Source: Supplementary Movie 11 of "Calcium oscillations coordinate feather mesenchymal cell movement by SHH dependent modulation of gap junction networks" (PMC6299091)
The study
The authors use cultured embryonic chicken dorsal skin to ask how calcium channels, gap junctions and signalling pathways relate to mesenchymal cell movement as feather buds elongate.

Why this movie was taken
It is a drug test for CRAC channels, which open when the ER calcium store is emptied. An H&H stage 35 feather bud in a skin explant carries RCAS-GCaMP6s-T2A-mCherry. It is pretreated (30 min in the paper) in calcium-free solution with Thapsigargin (ER calcium pump blocker); the protocol then switches to 2 mM calcium solution. BTP2 (5 µM, CRAC channel blocker) is in both solutions. A companion movie shows the protocol without BTP2. Left: GCaMP6s (green, calcium) and mCherry (red, expression reference). Right: GCaMP6s/mCherry ratio in pseudocolour, probably blue for low. Confocal, perfused bath; solution exchange takes up to 2 min. The clock runs 00:00 to 10:58 (apparently min:s). First and last frames are both labelled 0Ca/Thap+BTP2; when calcium is added is not clear from these. Scale bar 50 µm.

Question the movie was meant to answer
With BTP2 present, does the calcium signal in the bud change during this protocol, and if so when, where and how much?

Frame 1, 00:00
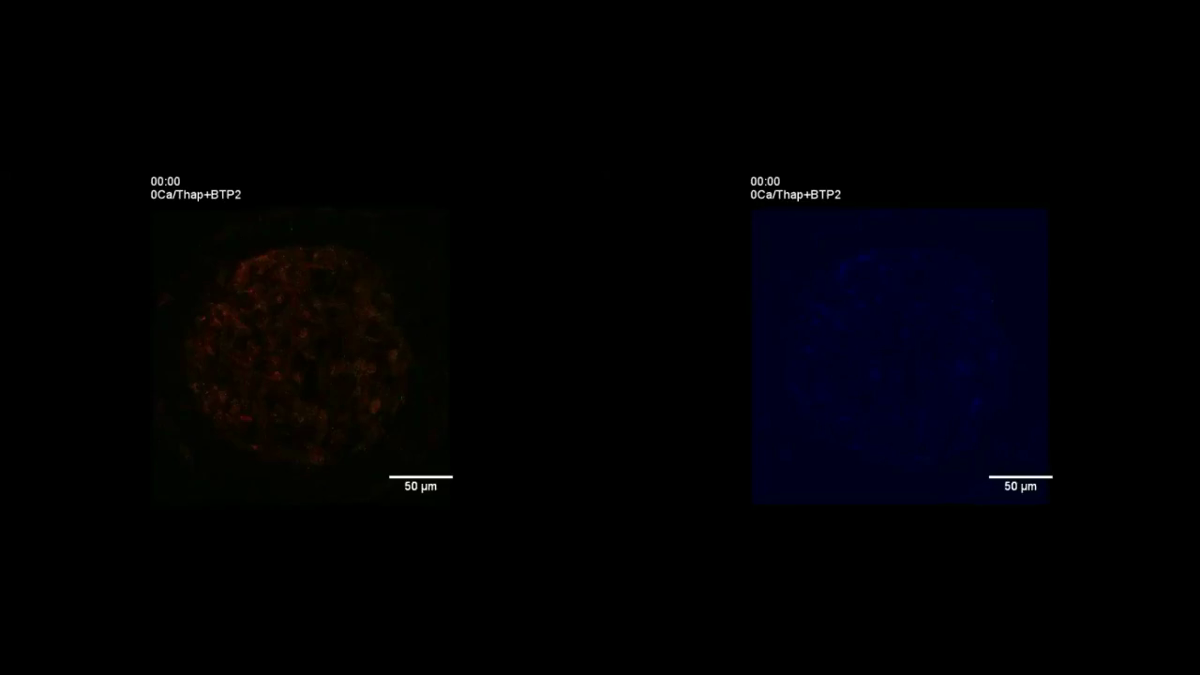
The feather bud's cells are sitting at low cytosolic calcium, as expected with no calcium outside to enter and stores that have probably already leaked empty. The disc of reporter-expressing cells, about 180 µm across, is mostly mesenchymal core; a few faint, flattened cells lying 15–25 µm outside it probably belong to the epithelial wrapping. The GCaMP6s/mCherry ratio stays near the bottom of its scale. A few groups, mostly toward the bud's margin, look slightly brighter in the ratio view, but they are the cells that express most mCherry. Expression, not extra calcium, probably makes them stand out.

Normally, SERCA pumps refill the ER against a steady leak. When the store runs down, STIM proteins in the ER membrane sense the loss and open Orai pores in the plasma membrane, the CRAC channels, so that calcium enters from outside. Thapsigargin blocks SERCA, so the leak goes unopposed and the channels should be called open, but calcium-free solution gives them nothing to carry. Returning 2 mM calcium would then reveal entry as a rise in ratio, unless BTP2 blocks it.

The low ratio alone proves neither store depletion nor block, because calcium-free solution also removes other routes of entry. This frame is the baseline for the calcium return.

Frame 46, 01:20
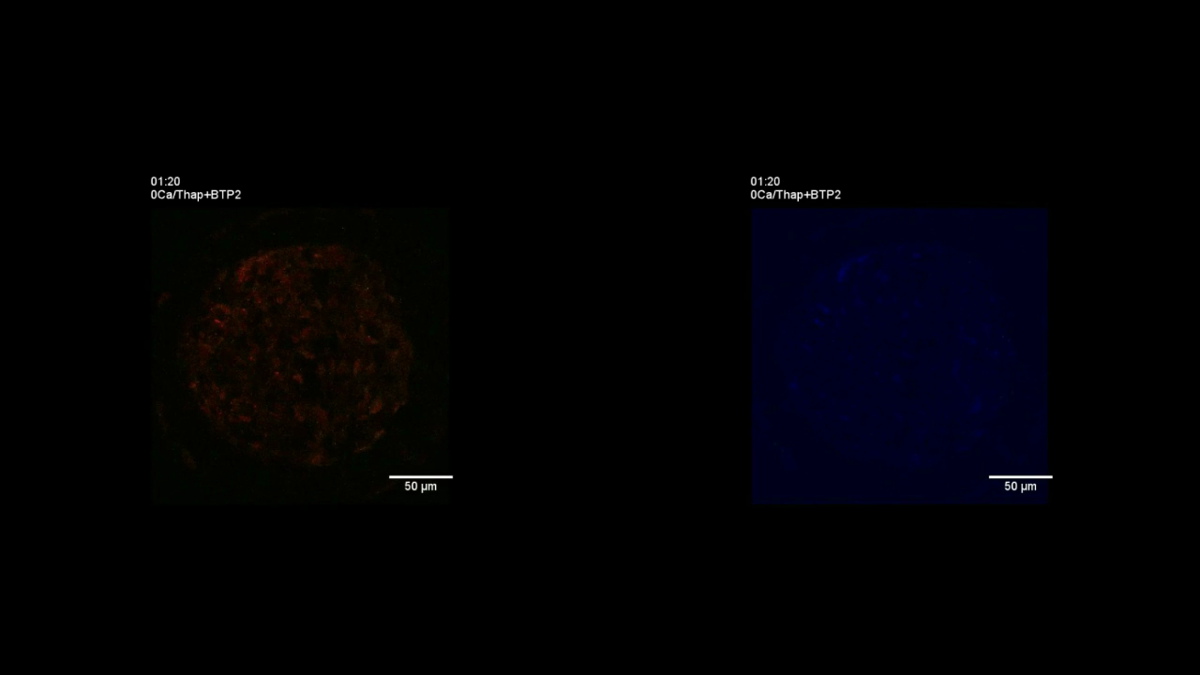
The bud's cells hold their low calcium baseline for these 80 seconds: the GCaMP6s/mCherry ratio stays near the bottom of its scale in core and margin alike, with no bud-wide rise and no wave passing from cell to cell. The label still reads calcium-free with Thapsigargin and BTP2, so the cells have little outside calcium to admit.

Thapsigargin provokes no visible release here, which fits stores that largely emptied during pretreatment, although a slow leak cleared by plasma-membrane pumps could go undetected. The group of cells along one margin that keeps standing out is simply the strongest mCherry-expressing group; its GCaMP6s signal is high in proportion, so it gives no evidence of residual calcium. Fainter spots elsewhere come and go, probably through noise and slight shifts in which cells are in focus.

The steady baseline helps judge a later rise, but does not yet test BTP2.

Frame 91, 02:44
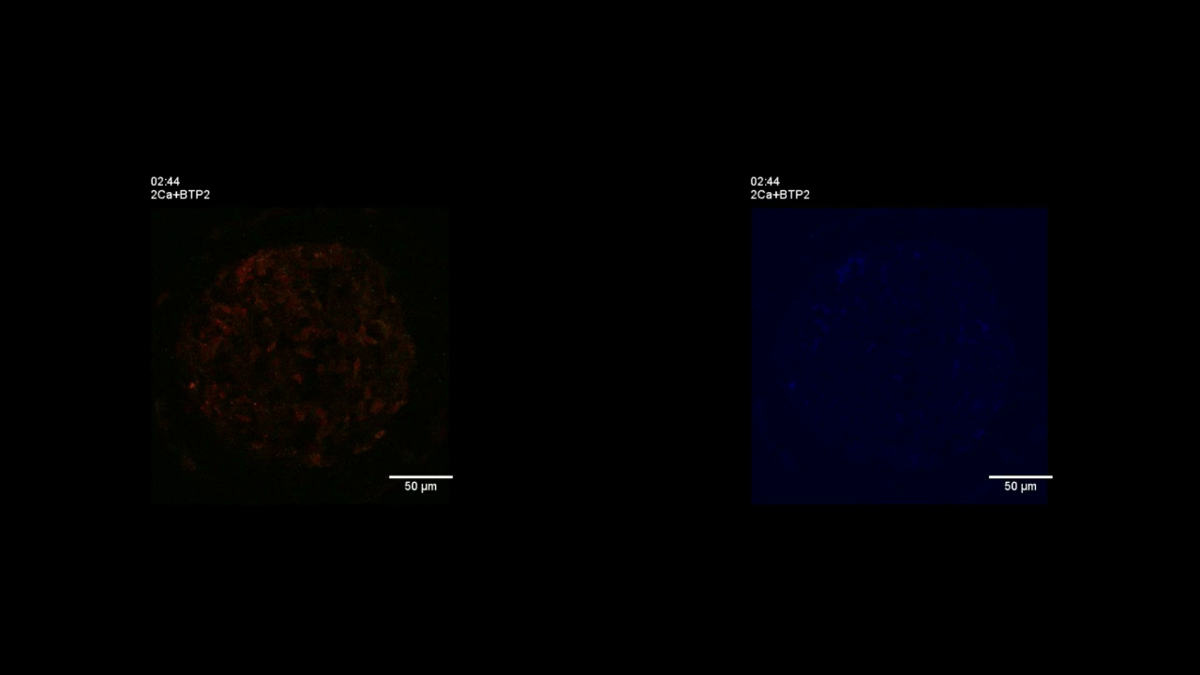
The bud's cells show no detectable calcium entry in the first 42 seconds after the label turns to 2 mM calcium with BTP2, at 02:02. The GCaMP6s/mCherry ratio stays near the bottom of its scale in core and margin, and the strongly expressing marginal cells do not change either.

The label no longer lists Thapsigargin, but it binds SERCA almost irreversibly, so the stores probably remain unable to refill and STIM should still be signalling Orai to open. A flat ratio is what BTP2-blocked CRAC channels would give. It is also what an unblocked bud gives at this time: in the companion movie, where the label changes at the same clock time without BTP2, the ratio is still flat here. The silence therefore says nothing yet about the block.

Bath exchange takes up to 2 minutes, and calcium must then reach the cells between the bud's tissue layers, so entry may not yet be possible.

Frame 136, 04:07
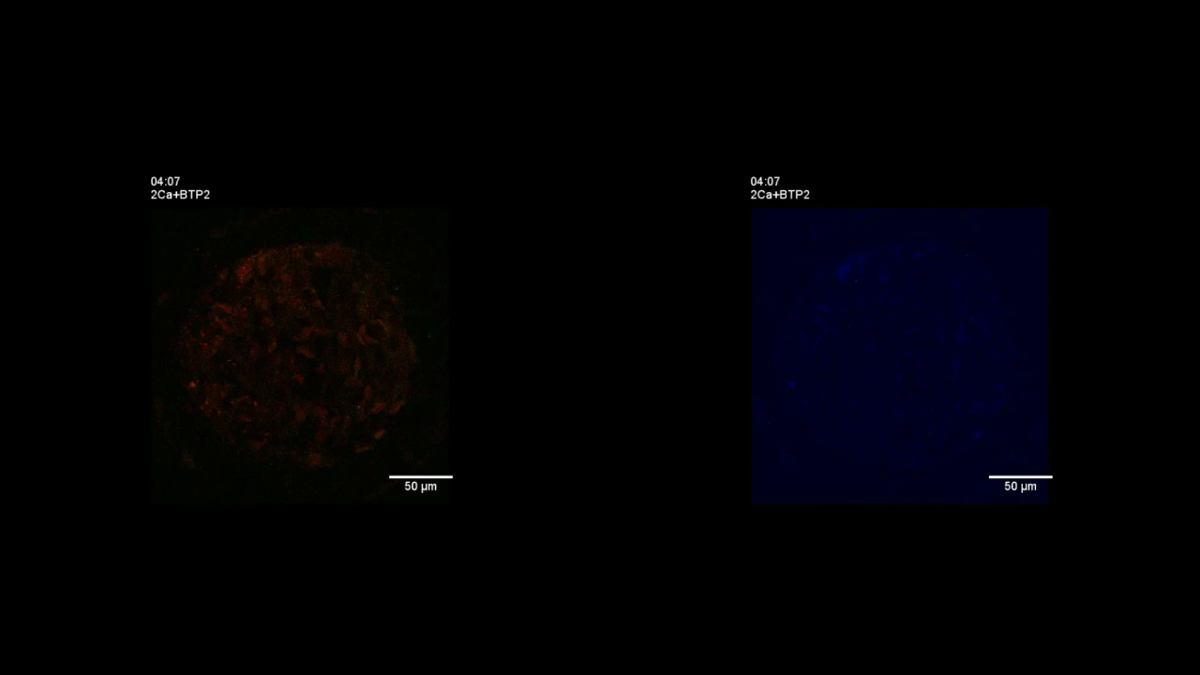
The bud's cells still admit no detectable calcium 125 seconds after the label changed to 2 mM calcium with BTP2. The GCaMP6s/mCherry ratio stays near its floor in core and margin, with no lasting rise and no spread between neighbours. mCherry-expressing cells remain in view in much the same places, so loss of focus is unlikely to be hiding a bud-wide response.

The stated 2-minute exchange has just passed, yet this is not evidence of block, because the companion bud without BTP2 is also silent at this point. Something common to both protocols holds entry back: slow arrival of calcium at the cells is one guess, and calcium being taken up by buffer or matrix left depleted by the calcium-free solution is another. GCaMP6s also responds steeply to calcium (Hill coefficient about 3.5; PMC7084697) and reports poorly at very low levels, so a small early leak could go unseen.

Nothing in this movie so far independently confirms that calcium has reached the cells or that the stores are empty.

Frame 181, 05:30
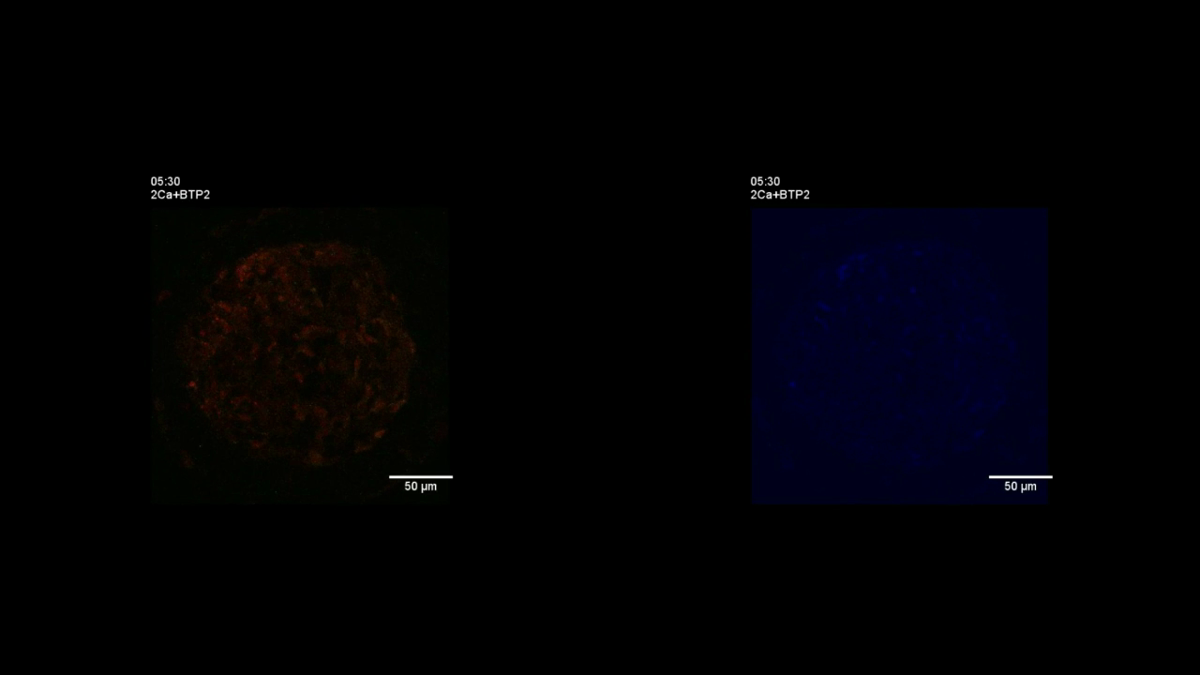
The bud's cells still show no detectable calcium entry, now about 3.5 minutes after the label changed to 2 mM calcium with BTP2. The GCaMP6s/mCherry ratio stays within about 1–2% of its baseline in core and margin, and the mCherry-expressing cells hold their places.

This long silence cannot be credited to BTP2, because the companion bud without the drug is just as flat at the same clock time. Solution delivery alone explains it poorly: in another bud of this study, high potassium begins to raise calcium about 30 seconds after its label. Perhaps the bath line was longer in the CRAC protocol, or residual chelator and calcium-starved tissue must first take up calcium before the free level around the cells rises. The epithelium could also hold calcium back from the mesenchyme if its junctions seal well.

The test of BTP2 therefore still lies ahead: it depends on how far and how widely the ratio rises once calcium is available, compared with the companion bud.

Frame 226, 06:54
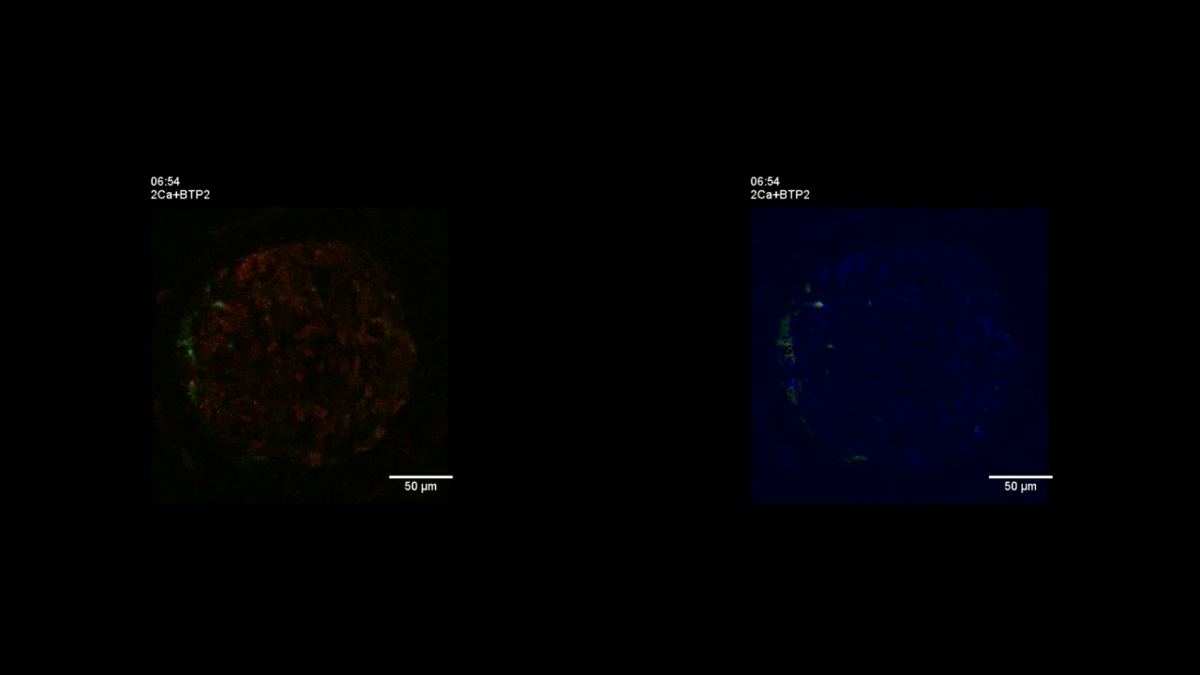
Cells along one flank of the bud now raise their cytosolic calcium, the first clear response in this movie. It begins near 06:05, about 4 minutes after the label changed, and by 06:54 patches along roughly 90 µm of margin read high, with a smaller patch farther around the edge and a few isolated cells just inside. GCaMP6s itself brightens there, to nearly four times its baseline ratio, while mCherry does not fall. The cells are the outermost mesenchyme or the adjoining basal epithelium. The opposite margin begins a much weaker rise from about 06:30, and the core gains only about a fifth.

The companion bud without BTP2 starts at almost the same time, near 06:00, but by 06:54 its whole section, core included, stands about sixfold above baseline, against about 1.4-fold here. Calcium has therefore probably reached this bud too, and BTP2 appears to hold back most entry rather than delay it.

What remains at the margin may be incompletely blocked Orai or another route, such as connexin hemichannels, which low external calcium can open. TRPC3 and TRPC5 are less likely, since BTP2 also affects them (PMC10055512). Local damage is possible. Patchy recruitment does not establish cell-to-cell spread.

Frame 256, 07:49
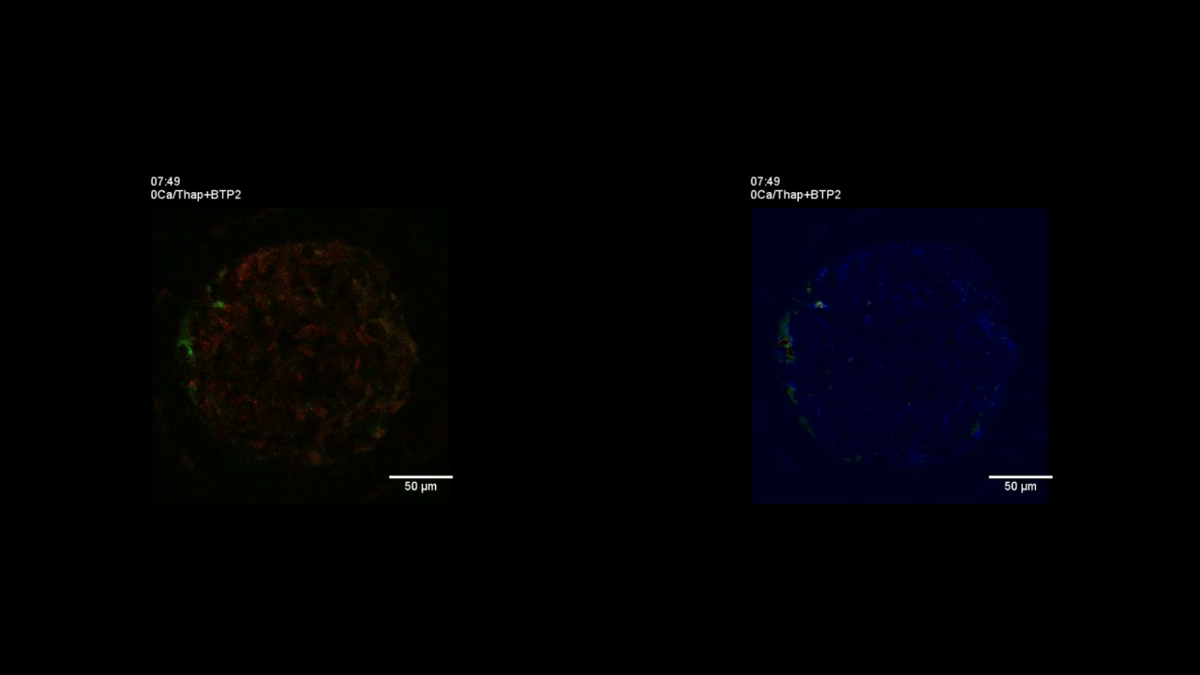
Cells along the responding flank keep their calcium raised even though the label returned to calcium-free with Thapsigargin and BTP2 at 07:05. The flank as a whole peaks near 07:30, at about 4.5 times its baseline ratio, and has barely begun to ease by 07:49; parts farther along it and a cell just inside have dimmed. The rest of the bud still climbs slowly: the opposite margin reaches about 1.8 times baseline and the core about 1.5, too little to show clearly on the ratio scale.

Residual calcium around the cells probably sustains all this, because only about 45 seconds have passed and the companion bud without BTP2 is also still rising at this time, to about tenfold. With SERCA blocked, cells must clear calcium mainly through plasma-membrane pumps and sodium-calcium exchange, which would also slow recovery.

The flank's early dimming hints that clearance or channel inactivation there already balances entry. A full fall after washout would support entry from outside; persistence would point to damaged cells or release from within. Neither outcome alone would identify the channel.

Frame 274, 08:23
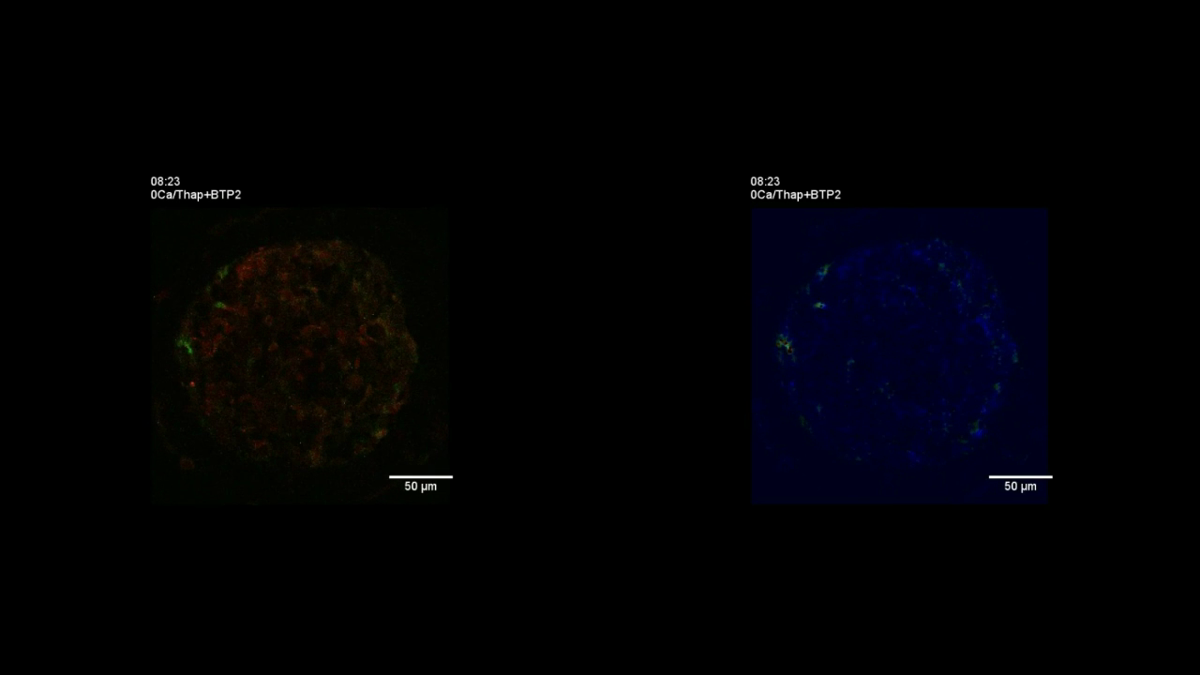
The responding flank is now clearing calcium unevenly, about 80 seconds after the label returned to calcium-free solution, while the rest of the bud still gains it. The flank's strongest patch falls from the top of the ratio scale toward intermediate values, and the patches farther along it fade almost to the scale's floor, mostly by 08:12. Export, probably by plasma-membrane pumps and sodium-calcium exchange, or inactivation of the entry route seems to be overtaking entry there. Falling bath calcium explains this poorly, because the companion bud without BTP2 only reaches its maximum around 08:20. The fading also argues against irreversible damage across the whole flank.

Recovery is not uniform. A cell just inside the flank flickers but stays raised, and a marginal patch near it gains GCaMP6s signal after about 08:06, while its neighbours decline.

The opposite margin is no longer only speckle: its ratio has climbed steadily to about twice baseline, and low-level signal becomes visible there from about 08:00. The core has risen about 1.7-fold but stays low on the scale. Continued entry from calcium still around the cells is the simplest reading of these gains.

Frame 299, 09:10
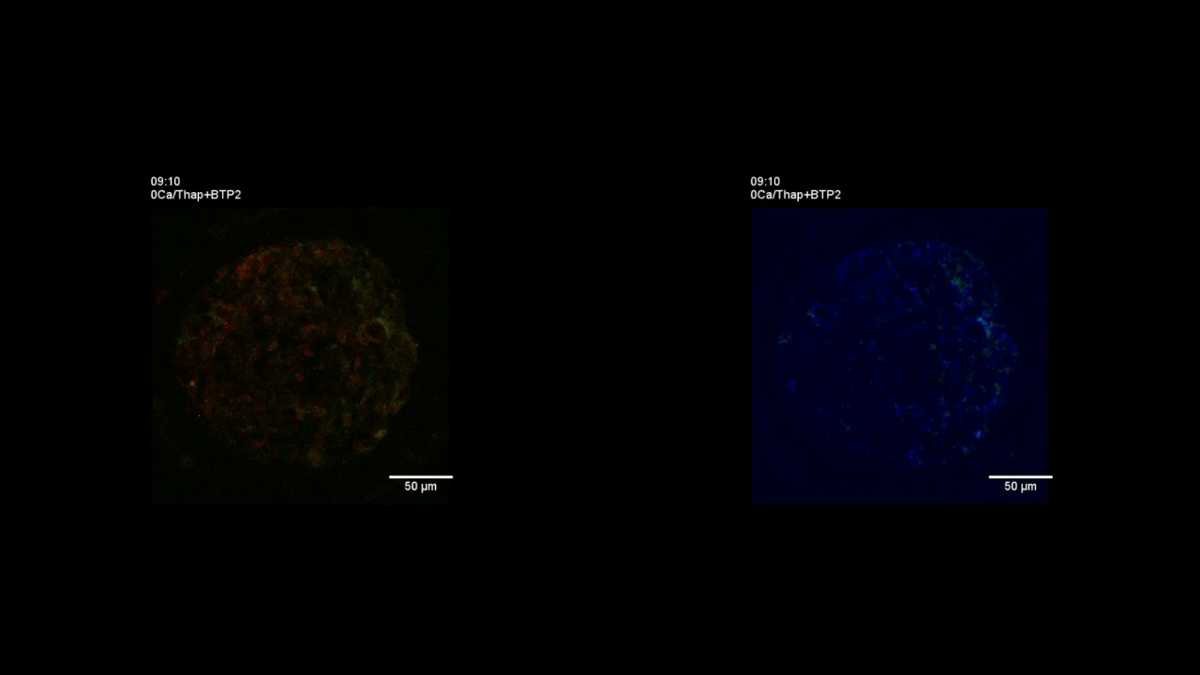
The first flank loses much of its raised calcium by about two minutes after the label changed to calcium-free solution, down to about twice baseline and low on the ratio scale, but not by a single smooth fall. Its strongest patch fades steadily, while cells about 12 µm inside the margin flare within seconds at about 08:30, stay near the top of the scale until about 08:50, and are well down by 09:10. A transient this brief and local argues against lasting damage there and suggests that these cells still export calcium, even with SERCA presumably blocked.

The opposite margin continues the slow rise it began before the label returned to calcium-free, and now overtakes the first flank at about 2.5 times baseline, although its cells reach only low to intermediate values. GCaMP6s brightens there while mCherry hardly changes. The core edges up to about twice baseline. No wave crosses it: both sides began on their own, within about half a minute of each other.

The companion bud without BTP2 is just starting to decline, so effective calcium around the cells has probably begun to fall. Continued gain on the second side could be slow, partly blocked entry, with a slight focus shift contributing; the route remains unresolved.

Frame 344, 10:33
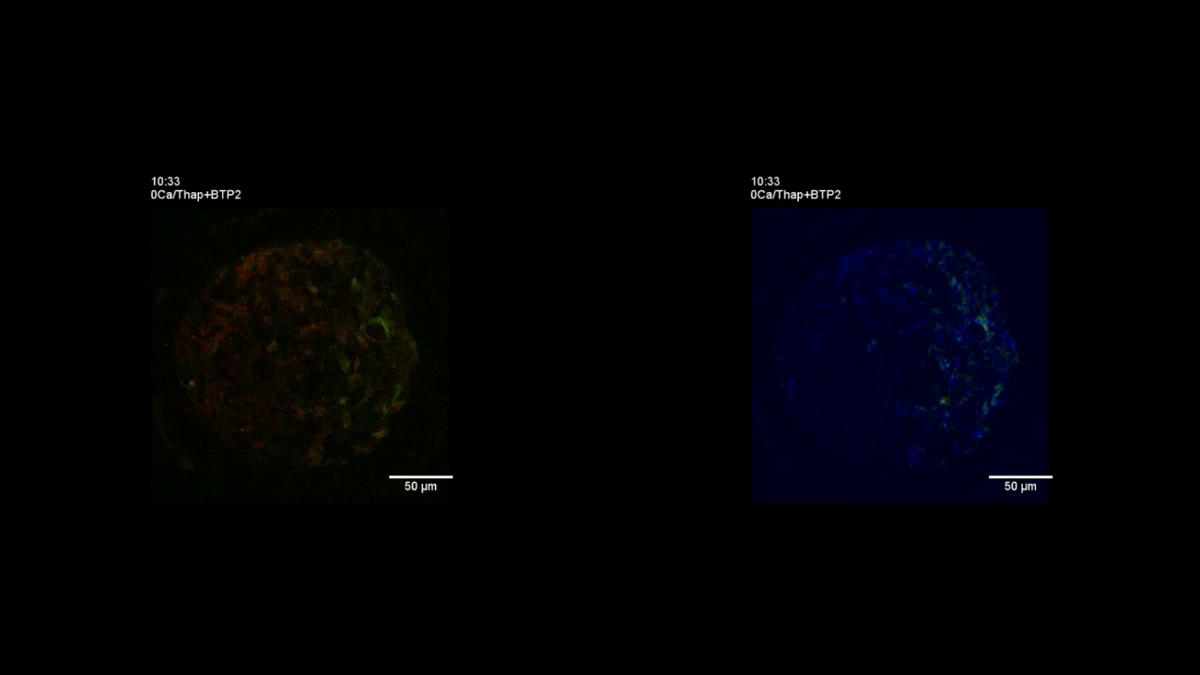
Cells on the second side of the bud keep raising their calcium until about 10:00–10:28, to nearly three times baseline, while the first flank drifts down to about 1.9 times baseline. On the first side, one cell about 16 µm inside the margin fires a brief transient from about 09:39 to 09:55. On the second side the brightest cells border the outer side of a small round cavity and reach upper-intermediate ratios, and patches up to about 50 µm inside the margin rise by 10:06 to 10:33. GCaMP6s brightens in elongated cells there while mCherry stays nearly steady, so reporter loss does not explain the change, though a gradual focus drift could contribute. The core creeps up to about 2.5 times baseline.

The companion bud without BTP2 falls by almost half over this time, so its entry is no longer keeping up with export. The second side's gain is thus out of step with washout. Calcium trapped in the tissue, release from stores that were not empty, or weak export are possible. Recruitment is patchy and takes minutes, unlike the fast calcium waves known in other tissues, so gap-junction spread is not shown. This late rise cannot be assigned to CRAC entry, nor does it show that BTP2 failed.

